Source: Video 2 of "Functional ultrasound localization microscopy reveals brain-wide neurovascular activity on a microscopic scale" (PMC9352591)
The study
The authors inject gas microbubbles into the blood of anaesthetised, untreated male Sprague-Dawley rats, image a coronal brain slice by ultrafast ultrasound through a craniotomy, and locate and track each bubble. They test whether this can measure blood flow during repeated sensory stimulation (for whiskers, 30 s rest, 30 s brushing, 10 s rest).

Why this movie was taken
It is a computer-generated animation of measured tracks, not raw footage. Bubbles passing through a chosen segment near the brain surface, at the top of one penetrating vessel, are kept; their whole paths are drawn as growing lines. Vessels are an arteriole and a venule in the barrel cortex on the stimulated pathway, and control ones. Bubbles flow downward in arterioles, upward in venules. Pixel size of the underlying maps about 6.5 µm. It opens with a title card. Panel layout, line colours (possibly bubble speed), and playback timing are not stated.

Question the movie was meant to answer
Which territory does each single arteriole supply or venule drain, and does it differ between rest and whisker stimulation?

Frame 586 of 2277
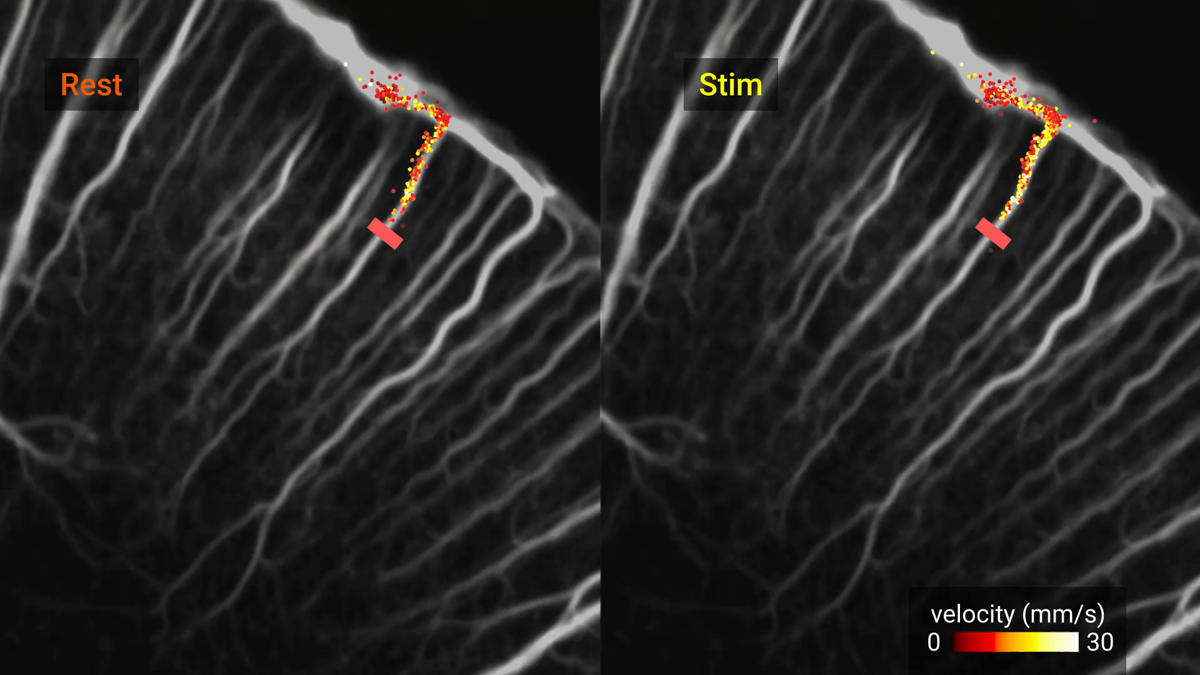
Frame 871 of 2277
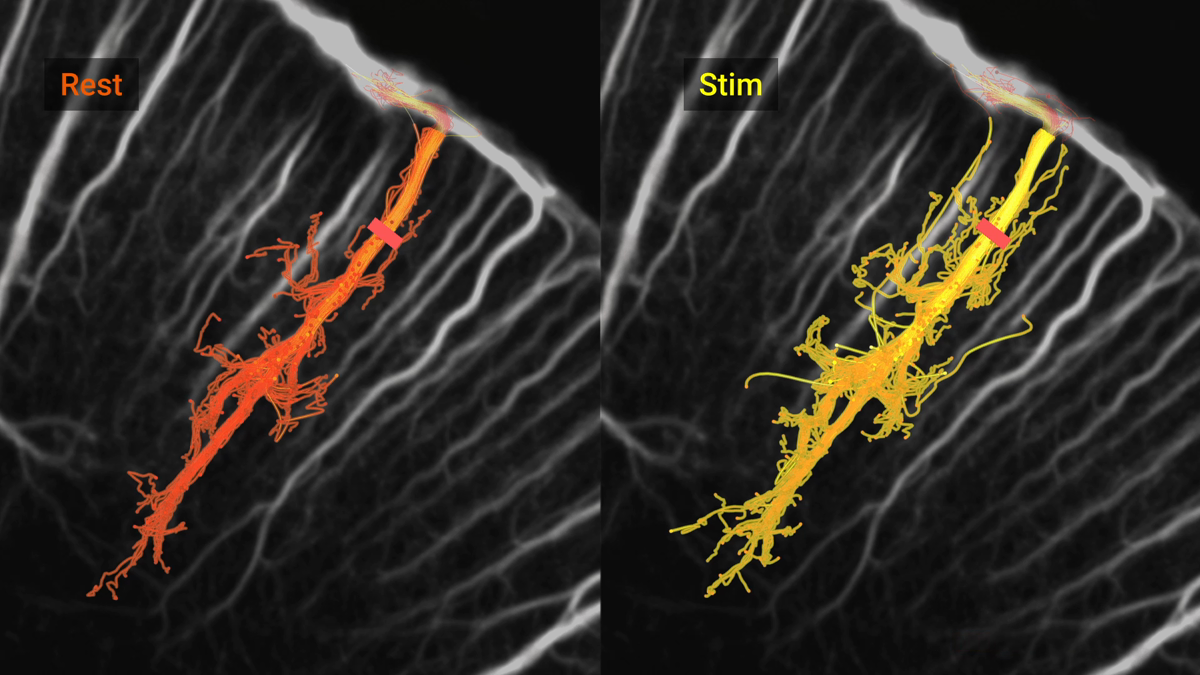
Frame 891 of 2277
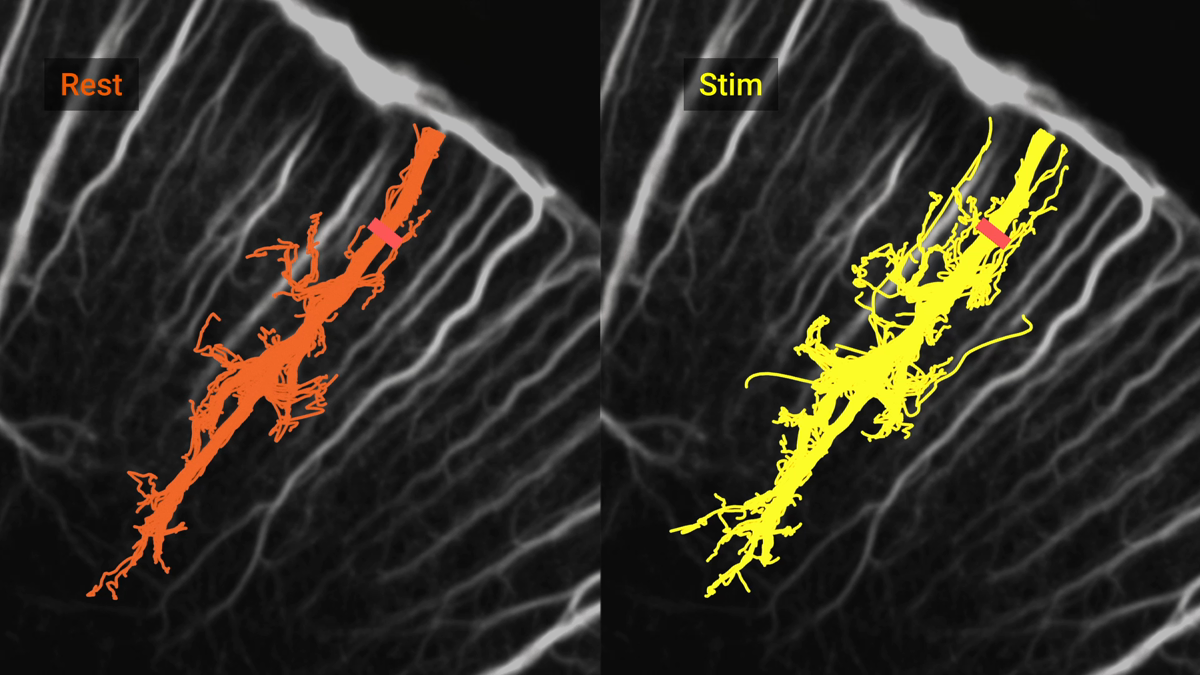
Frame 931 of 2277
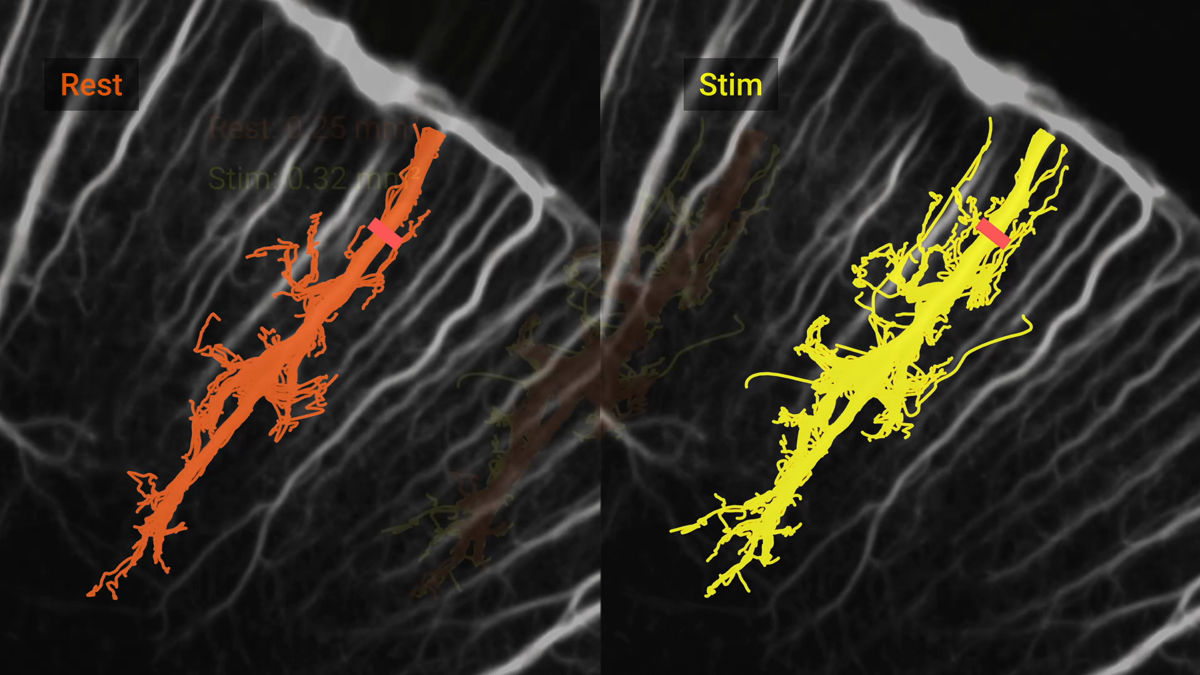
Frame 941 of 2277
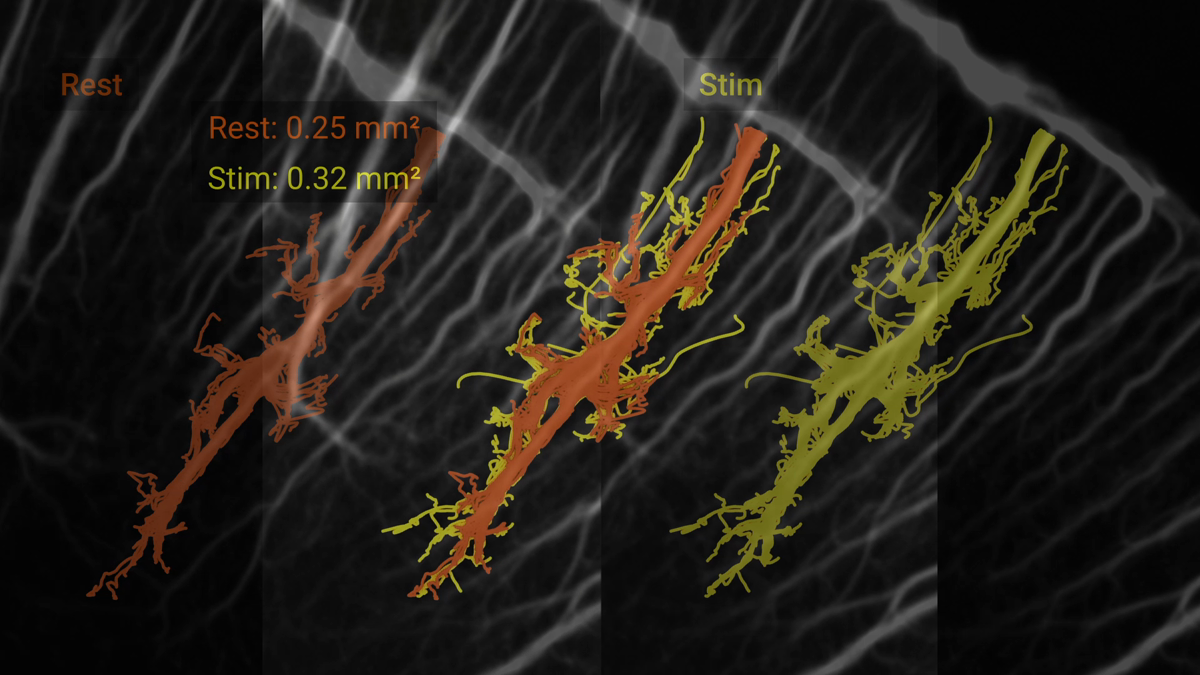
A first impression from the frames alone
Stimulation barely changes speed in the upper arteriole but clearly raises it in the paired venule. Seen: by the speed key, the arteriole's upper trunk stays just over 20 mm/s in both states, while the venule's upper trunk rises from about 8-9 to about 13-20 mm/s. Established: volume flow is mean speed times cross-section. Inference: if flow rises through the pair, an arteriole with unchanged speed must have widened, whereas a venule that hardly dilates must carry the extra flow as speed. The speed asymmetry could therefore be an indirect sign of arteriolar dilation below the 6.5 µm pixel, and may be stronger evidence than the area gains. The vessels need not share all their flow, and draw order or denser tracks could bias the shading.

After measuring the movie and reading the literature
Blood speeds up in both vessels, not one
The movie seems to show whisker brushing speeding blood only in the outgoing venule, but in this one pair the paper's own plots show blood speeding up in both the feeding arteriole (+24%) and the venule (+30%), so most of the visible contrast comes from how the coloured lines are drawn and read.

The decisive test, speeds of single tracks with matched bubble numbers, could not be run: the movie offers only drawn colours, for one arteriole and one venule.

When whiskers are brushed, more blood enters the barrel cortex through penetrating arterioles and leaves through venules. A vessel can carry more by widening, by flowing faster, or both. The first reader saw the arteriole's colour hardly change and the venule's change a lot, and inferred hidden arteriolar widening.

I converted colours to speed with the movie's key (self-check error at most 0.5 mm/s). The venule speeds up, from about 9 to 14-15 mm/s by colour. The arteriole is not constant: 18.7 to 21.6 mm/s above the gate and about 13 to 20 mm/s just below it. Above the gate the colours do favour the venule, as the reader said. But 'just over 20 in both' returns only if one reads pixels that match the key, which keeps 94% of stimulated and 34% of resting central pixels and drops slower orange lines. Venule colours match the key poorly, so the size of its jump is unreliable. That drawing causes the excess contrast is inferred, not tested. An arrival-time measure was uninformative.

The paper plots these two vessels. At 200 um the arteriole gains 24% in speed and 37% in diameter, the venule 30% and 22%; control compartments stay flat. For this pair the inference fails: the arteriole does speed up, and the venule is reported to widen.

A modest asymmetry is real in the group and published: +11% in 20 upper arterioles, +17% in 18 upper venules; deeper, +4% against a venule median near 15%. The group's count-to-speed ratio also rises more in arterioles (1.18 against 1.08), which favours the reader; in this pair it goes the other way (1.11 against 1.23). Two-photon work in awake mice found penetrating-arteriole speed not rising while diameter did; single-vessel MRI in rats found similar speed gains in both. So the idea is known, and fits deep arterioles better than this upper trunk.

One caution: diameter is the width at half the resting peak, so more counts alone widen it. A Gaussian profile would give +18% in upper arterioles (reported +19%) and +30% in this venule (reported +22%); other shapes give much less, and this arteriole exceeds it. This is a calculation, not a measurement. It leaves the size of dilation open and does not rescue the claimed contrast.

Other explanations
1. Real asymmetry from arteriolar dilation beside a hardly dilating venule (the reader's view). For: the group speed gap; deep arterioles gain count (+27%) and diameter (+22%) with only +4% speed; and in the group at <400 um count/speed, a rough width proxy, rises more in arterioles (1.18, n=20) than in venules (1.08, n=18). Against, in this pair: the upper arteriole speeds up 24%, the reported venule diameter rises 22%, and count/speed rises more in the venule (1.23) than in the arteriole (1.11), opposite to the prediction. The proxy assumes constant bubble concentration and detection. About 10% for this pair's upper trunks; plausible for the group, especially deep arterioles.

2. Denser stimulated tracks alone brighten the lines, with no speed change. For: poor colour match to the key and an overstated venule; uninformative kymographs. Against: the paper's speed profiles, group tests, and control compartments that stay near zero in speed. About 3%.

3. The two vessels are not a matched circuit, so conservation of flow between them does not apply. No track was shown or tested as crossing from one to the other. A caveat that weakens rival 1 rather than an explanation of the colours (inference).

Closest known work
Nearest: PMC9352591 (source; opened): same two vessels, same stimulus, speed and diameter plotted; it contradicts 'barely changes' and already reports the larger group speed gain in venules. Nothing about the speed contrast is left as new.

PMC8270975 (passages read): two-photon in mouse barrel cortex; in awake mice penetrating-arteriole RBC velocity did not increase (4 of 6 networks could be measured) while diameter did, and the authors suggest arteriolar flow rises primarily through a volume change. Same idea as the reader's inference, measured directly; differs in species, state and stimulus.

PMC8454982 (passages read): single-vessel phase-contrast fMRI in rat; velocity gains indistinguishable between arterioles (3.12+-0.87%) and venules (3.60+-0.80%); a different method.

PMC9039668 (passages read): fUS red-cell speed in single rat cortical vessels, median rise about 15% on forepaw stimulation.

Left as possibly new: only my caution about the count-dependent diameter definition, not a finding of the movie.

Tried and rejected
First-arrival kymograph as an independent speed measure: Rest and Stim overlap in both vessels; it neither supports nor separates the readings. Strict key matching: reproduces the reader's figure but discards most Rest arteriole pixels, and nearly all venule pixels in the lower segments. Supplementary Video 1 as replication: codes flux, not speed. Speed times diameter squared as volume flow: not used, as diameter depends on count. Width of the coloured band as dilation: not used, as it grows with the number of tracks. Count/speed as a width proxy: argues against the reader in this pair but for the reader in the group.

